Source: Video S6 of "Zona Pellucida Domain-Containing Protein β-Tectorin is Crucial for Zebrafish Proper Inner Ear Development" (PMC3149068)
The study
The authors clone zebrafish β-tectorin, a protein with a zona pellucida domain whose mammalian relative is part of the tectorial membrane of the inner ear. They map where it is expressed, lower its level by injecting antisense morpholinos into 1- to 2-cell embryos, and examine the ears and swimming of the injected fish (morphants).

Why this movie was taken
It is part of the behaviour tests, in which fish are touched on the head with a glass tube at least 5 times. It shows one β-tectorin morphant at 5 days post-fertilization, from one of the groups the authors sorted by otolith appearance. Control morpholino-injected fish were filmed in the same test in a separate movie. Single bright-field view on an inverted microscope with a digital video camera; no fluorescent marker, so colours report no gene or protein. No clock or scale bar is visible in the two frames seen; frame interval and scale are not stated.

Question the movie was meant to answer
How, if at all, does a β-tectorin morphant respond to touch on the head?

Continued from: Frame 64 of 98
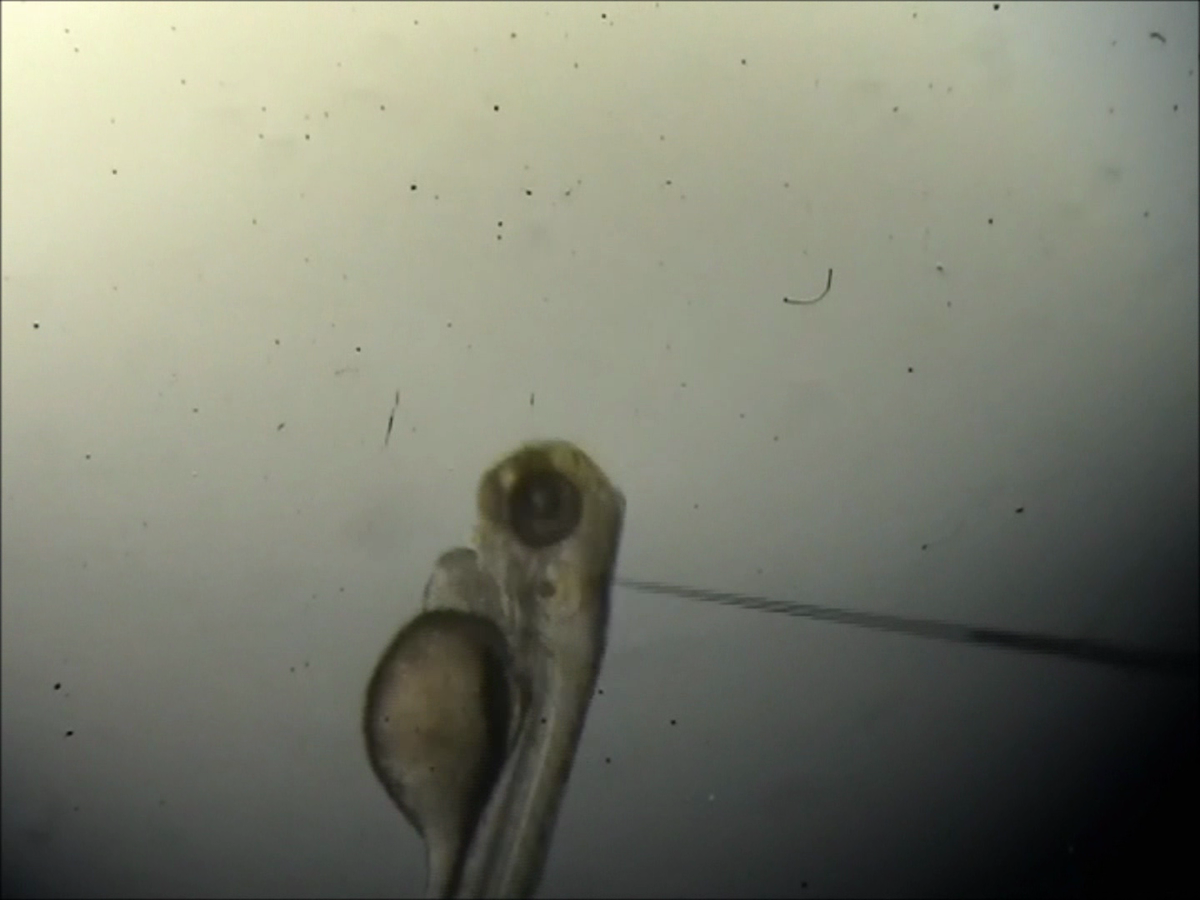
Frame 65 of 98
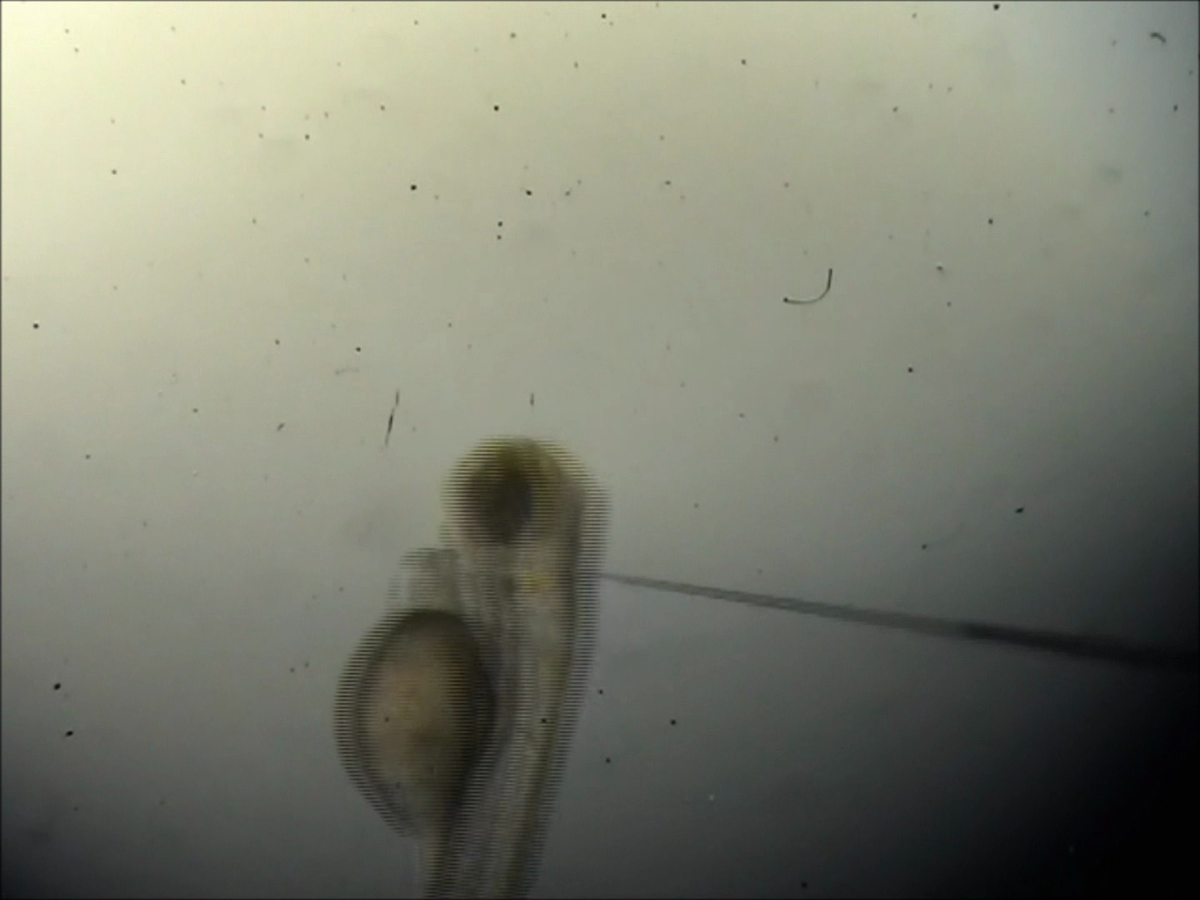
The larva is thrown abruptly toward its belly side by the firm fourth push, and whether its own muscle adds anything is open. Head, pericardium, yolk and visible trunk all shift, the head furthest. Interlaced video catches two instants in this frame, and the two outlines of the dorsal skin lie about a third of an eye diameter apart, the fastest movement so far. In one outline, the skin seems to have pulled clear of the glass.

The probe's outline is nearly single, but glass sliding along its own length would show little doubling, so this does not prove that the fish outran it. A push with sudden slip from the dish floor, recoil of a bent tail, or a hidden tail beat could each free the skin from the tip. The pigment on top of the head beside the ear has come into view while the eye's centre stays dim, so the head is rolling as it moves.

If the motion continues without the probe, complete sensory or motor failure becomes unlikely. A high threshold or slow recruitment of hindbrain and spinal circuits would fit better. Whether the trunk bends cannot yet be seen.

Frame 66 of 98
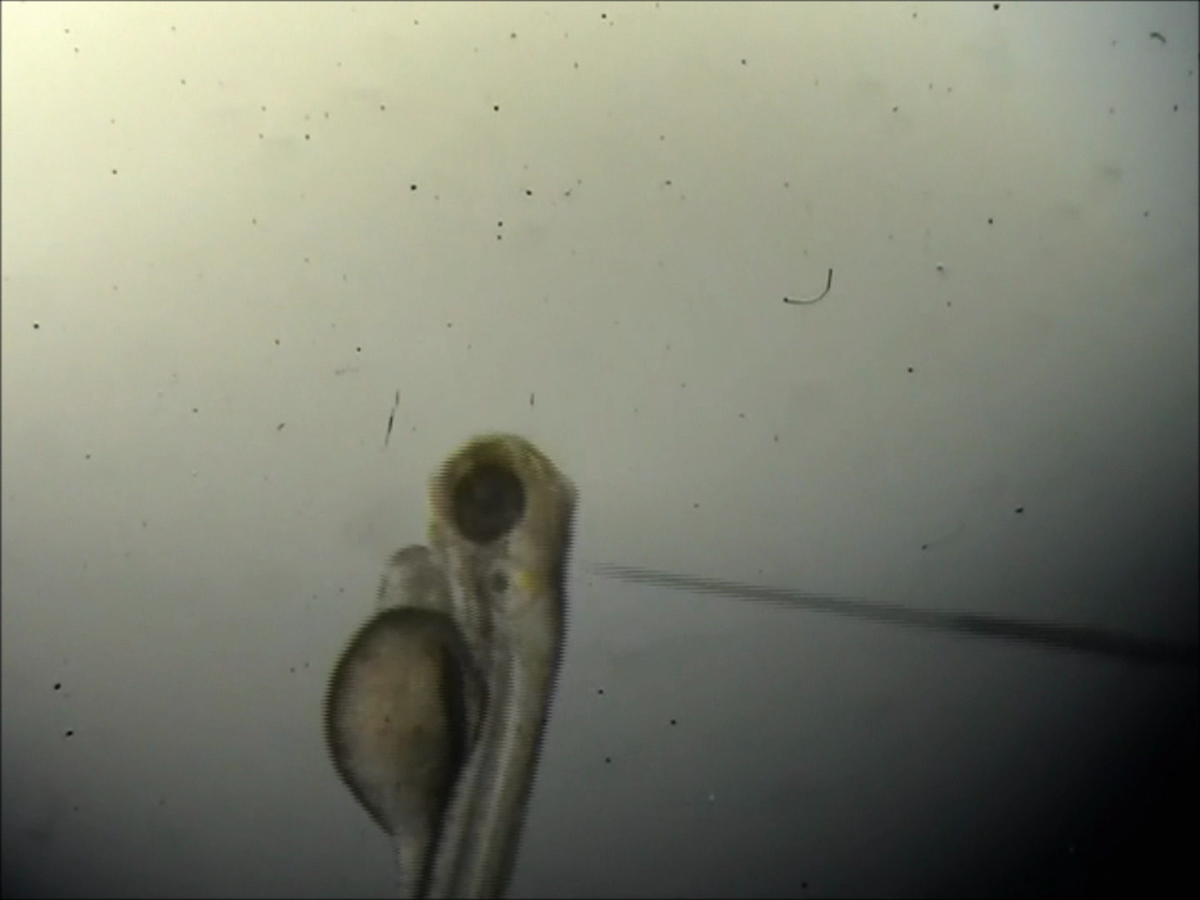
The larva is already slowing almost to a stop, so the abrupt jump has not become swimming. Its body shifts only slightly farther toward the belly and its outline is now nearly single, meaning most of the movement was over within about one frame. The dorsal skin is now clear of the tip, which is itself moving headward. Over two frames the head has travelled about 0.6 eye diameter, farther than the tip followed.

A larva flicked by the glass can coast or slip this short distance, so a passive push is at least as likely as muscle. The trunk is sharp again and not foreshortened, but the head has rolled about its long axis: the eye's bright centre is gone and the pigment on top of the head beside the ear now faces us. An off-centre push could tip the head in this way without muscle. The fish still lies on its side.

A normal escape usually pairs a C-bend with repeated tail beats that carry the fish well away. One weak twitch of the hidden tail remains possible, but sustained output from spinal swimming circuits is not evident.

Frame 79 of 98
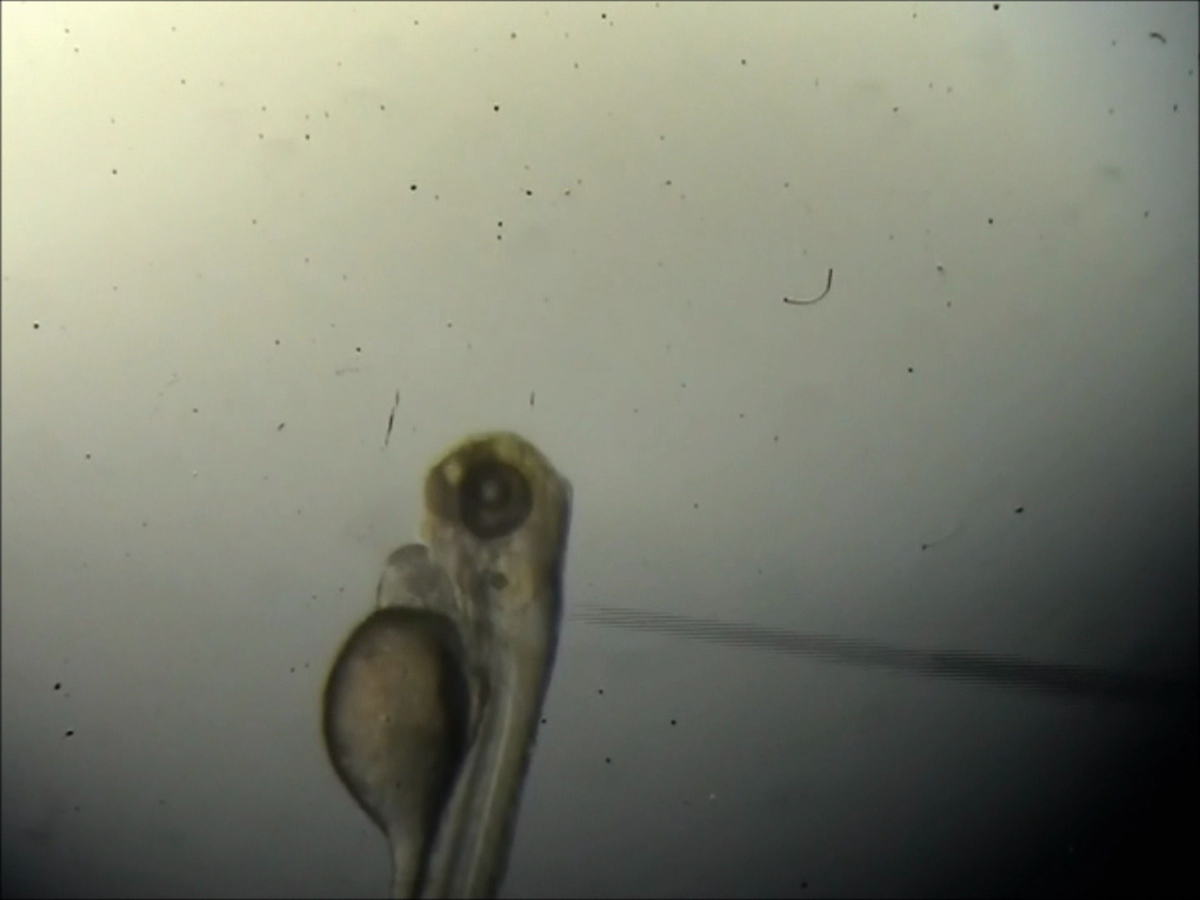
The larva makes no delayed escape after the firm fourth push: the brief jump leads to no swimming, which strengthens passive push and slip over a muscle response. Over the next several frames the body drifts only a little farther toward the belly, and the visible trunk stays straight.

The head, tipped by the push, slowly rolls part of the way back about its long axis. The eye's bright centre stays dim for about five frames and then gradually regains roughly half of its lost brightness, the eye shifts slightly dorsally within the head, and the pigment near the ear becomes less visible.

Gravity acting on the heavy yolk, or elastic recoil of the body, could do this without muscle. A righting reflex driven by the inner ear should turn the fish upright, yet it ends on its side again. That fits poor balance, but also weakness or edema. The probe now nears the skin behind the ear without clear contact, so this is not yet a fifth trial.

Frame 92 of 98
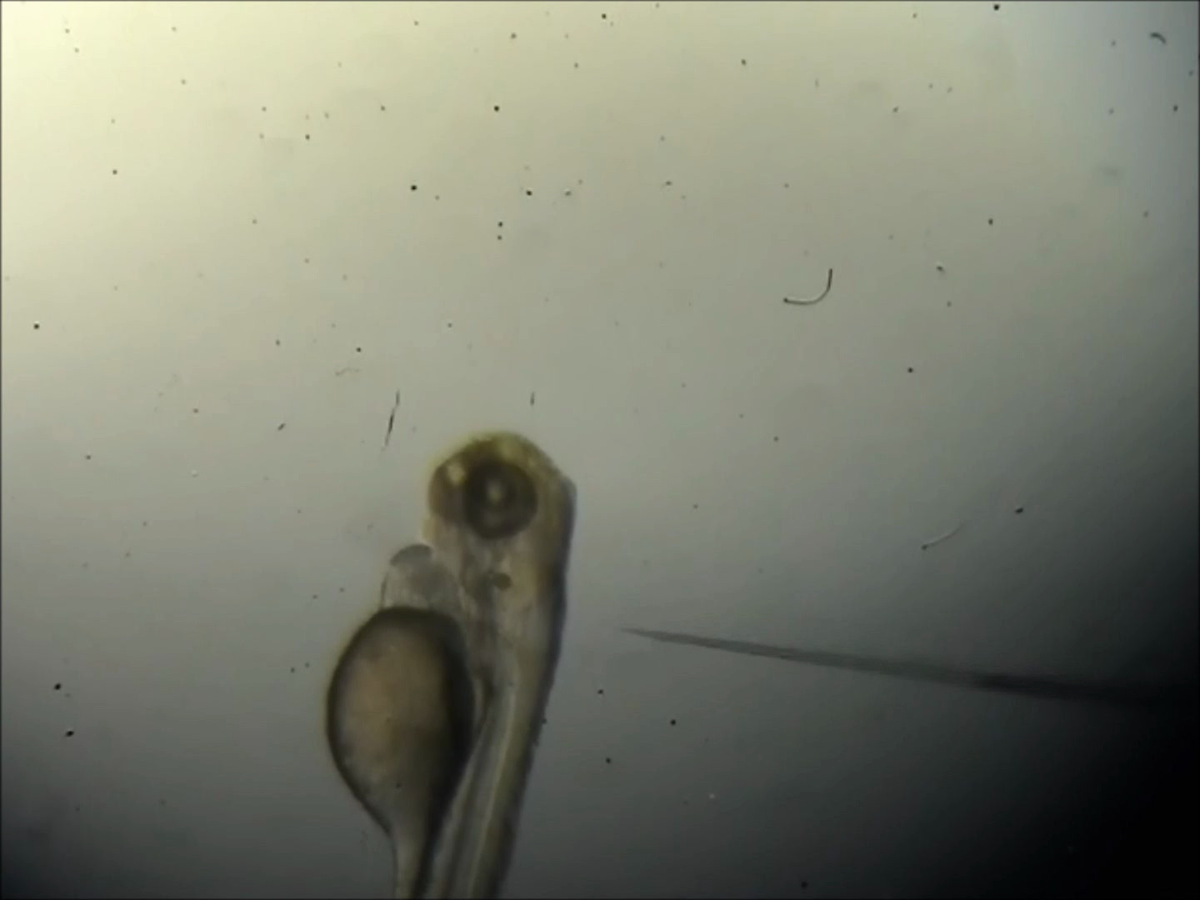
The larva stays quiet through another close approach, neither bending, swimming nor righting itself. The tip comes up to the skin just behind the ear, hovers there for several frames and withdraws. The skin is not visibly dented and the head is not pushed bellyward, so this was at most a graze and I would not count it as a fifth failed touch.

As the probe leaves, head, yolk and visible trunk drift back together very slightly toward the dorsal side. So small and slow a shift of the whole body fits elastic recoil of the hidden tail, or water drawn along by the glass, better than muscle.

The quiet after the firm push matters more: no late or spontaneous swimming bout appears, which again favours low central drive, weak muscle or general illness over numb skin alone. The side-lying posture remains compatible with an ear defect, but a fish that never swims cannot show whether its balance is faulty.

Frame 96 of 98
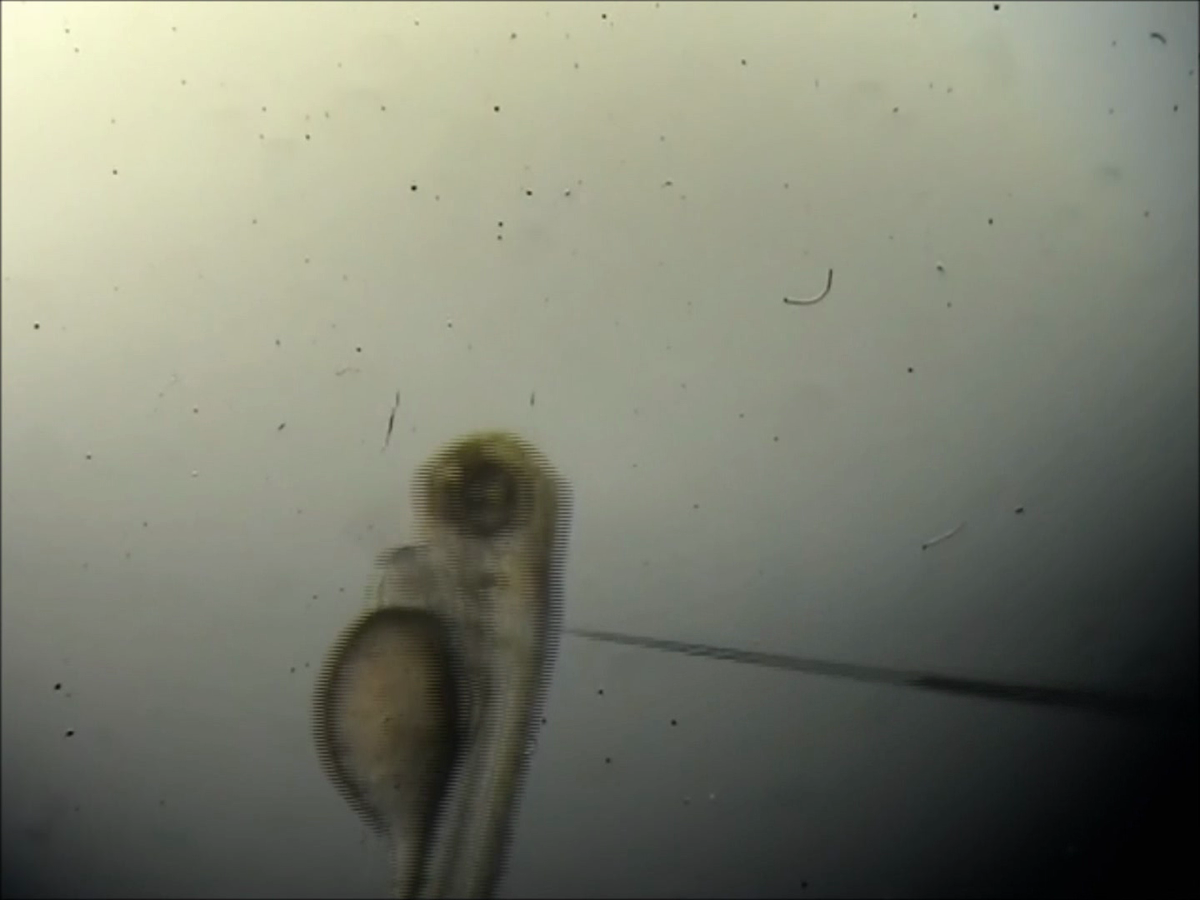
The larva is jolted by a probable fifth touch, just behind the ear near the hindbrain-spinal cord junction, and whether it answers is still open. It lies still while the probe wavers and approaches; then, as the tip reaches the dorsal skin, head, pericardium, yolk and visible trunk all shift toward the belly within one frame. The doubled outline comes from interlacing, which caught the moving fish at two instants.

The displacement runs from head to trunk, somewhat smaller toward the tail, and the trunk stays straight, so a push swinging the whole body is the likelier reading. In one outline the skin may already lie clear of the tip, as in the fourth trial, so an early tail beat or an out-of-plane bend remains possible.

Movement starting only as the glass arrives, after a quiet wait, is touch-linked. Only continued swimming would show that sensory endings, hindbrain or spinal circuits and muscle still connect.

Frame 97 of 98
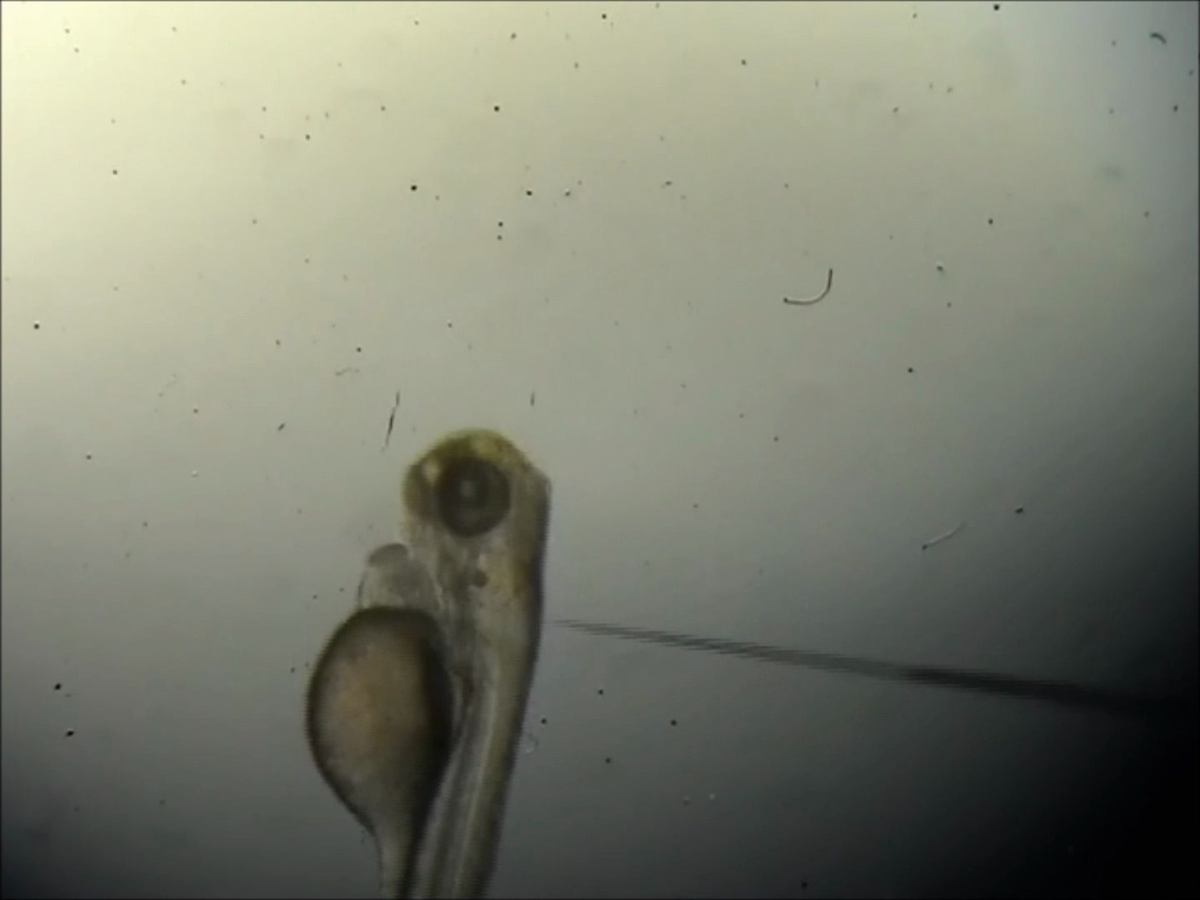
The larva is momentarily almost still within the probable fifth touch, with no escape swimming so far. Head, pericardium, yolk and visible trunk lie only slightly farther toward the belly than in the farther outline of the jolt. The nearly single outline shows little motion between the two instants of this frame, but does not show that the push is over: the fourth push also paused for a frame before its abrupt jump.

The trunk stays straight, without the foreshortening expected from an out-of-plane bend. The eye's bright centre has dimmed and the pigment on top of the head beside the ear shows more strongly, so the head has again rolled slightly, less than in the fourth push. The fish still lies on its side. The skin seems at or just clear of the faint tip, so a push remains likelier than muscle, though a single hidden tail twitch is possible.

A second stronger contact without a bend makes weak stimulation a poorer explanation. The touch-to-swimming pathway probably fails in sensation, hindbrain or spinal drive, or muscle, perhaps secondary to edema or general illness. An ear defect alone would not readily silence it. A late response to this last touch cannot yet be excluded.

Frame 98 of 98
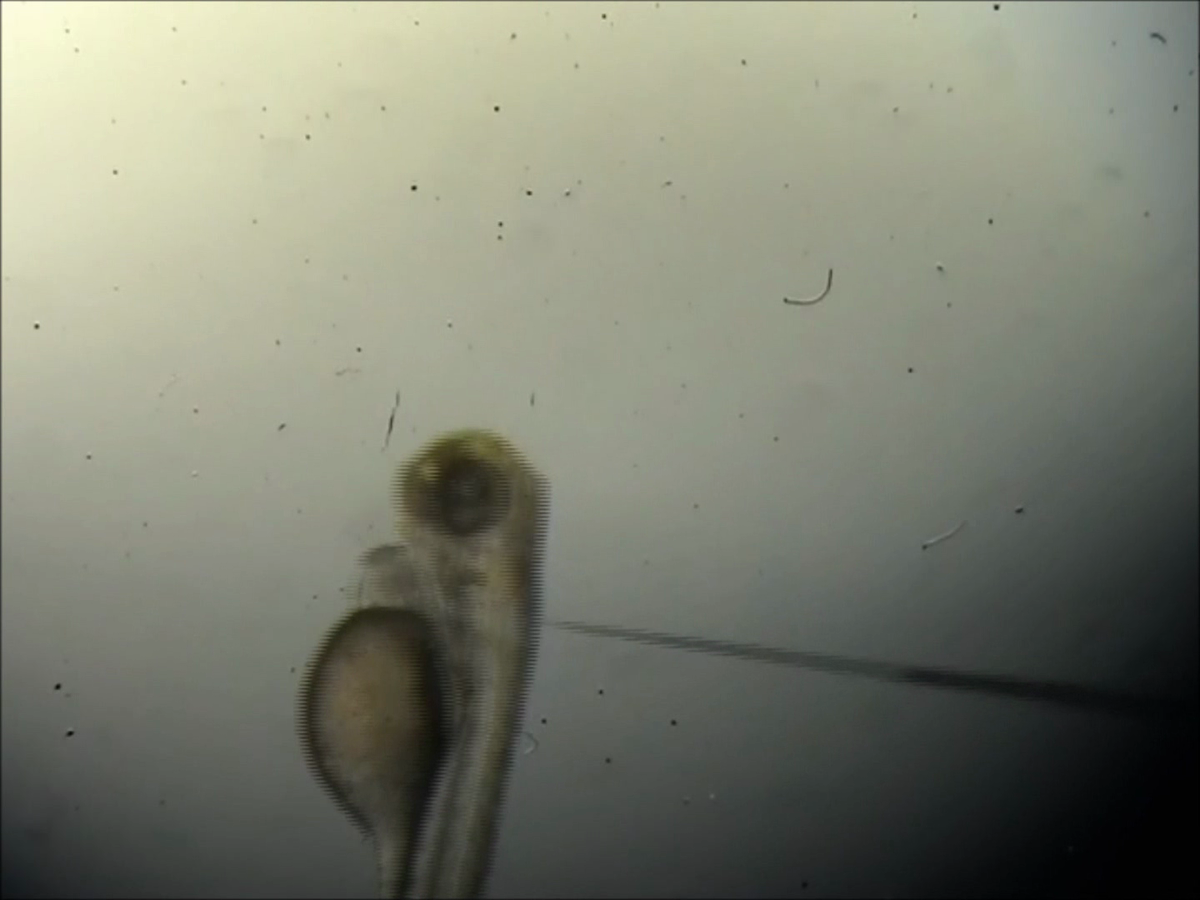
The larva is moving again as the recording ends, so the probable fifth touch has not finished playing out. Head, pericardium and yolk shift together toward the belly, the visible trunk slightly less, with the tip at or very near the skin behind the ear. One outline matches the previous position and the other lies farther along, so this may be one push advancing in steps or a repeated push.

The trunk shows no bend, so passive displacement remains likelier, but a hidden tail beat just starting cannot be excluded. Across four earlier contacts of varying strength, this morphant showed no clear escape, spontaneous swimming or righting. Weak sensory input, hindbrain or spinal drive, or muscle could explain that, with edema possibly contributing; an ear defect alone explains it poorly. One fish cannot tie the deficit specifically to β-tectorin loss.

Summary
In healthy larvae, touch-sensitive endings in head skin drive hindbrain escape neurons, which trigger a fast trunk bend and swimming. Inner-ear hair cells, loaded by otoliths, help keep the body upright.

This morphant lies on its side from frame 1, with swollen pericardium, large yolk, no visible inflated swim bladder and only one distinct otolith in the ear facing us. Touches at frames 6-9 and 22-29, between eye and ear, displace the body without a visible bend. A light contact at frames 36-45 and a slow press at frames 57-60 also bring no escape. The firmer push of frames 61-65 ends in a brief jump that has almost stopped by frame 66, so push and slip remain likelier than muscle. The head rolls during this push and settles slowly back from about frame 72, but the fish does not right itself. A close approach at frames 80-88 brings no response. A probable fifth touch begins at frame 96, and the larva is still moving at frame 98. Over the movie the head shifts about two eye diameters bellyward, mostly in steps linked to the probe.

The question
The movie answers partly. This morphant shows no clear escape to repeated head touch: no visible C-bend, sustained swimming or righting follows the four contacts between frames 6 and 66. The firm push is the strongest evidence, because it moves the whole body yet leads to no swimming through frame 95. The fifth contact (frames 96-98) is cut off before its outcome. In the study's control movie, by contrast, the larva, resting upright with the probe alongside, suddenly whips around and leaves the view within about two frames.

A weak twitch of the hidden tail cannot be excluded, especially at frames 65 and 98. The movie cannot locate the failure in sensation, central drive or muscle, test balance during swimming, or tie the defect specifically to β-tectorin loss.

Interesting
1. The larva has pericardial swelling and a large yolk (frames 1-98). Delay, poor circulation or morpholino toxicity could weaken it independently of the ear. I am fairly sure of the swelling, unsure of the cause. Heartbeat and blood-flow imaging, p53 co-knockdown, mRNA rescue and a genetic mutant would test this.

2. The larva shows no clear spontaneous swimming or righting, even between contacts. This suggests low central drive or weak muscle rather than numb skin alone. In another movie of the study, a morphant with a single otolith does move, repeatedly changing heading and curling, so knockdown does not always abolish movement and this fish may be more severely affected. Confidence is moderate, because the tail is hidden and the recording's duration unknown. Whole-body high-speed video, motor-nerve recording and direct muscle stimulation could separate these, with calcium imaging of trigeminal and Mauthner cells during touch.

3. The eye's bright centre dims sharply during the firm push (frame 63), while pigment on top of the head comes into view, and it recovers slowly over frames 72-95. It dims again, less, at frame 97. The head probably rolls with each strong push and settles back after the first. Gravity or elastic recoil would suffice; an active postural reflex is unlikely but possible. Confidence in the roll is fairly high, in its cause low. Tilting the larva while filming eye rotation, with and without anaesthetic, would test it.

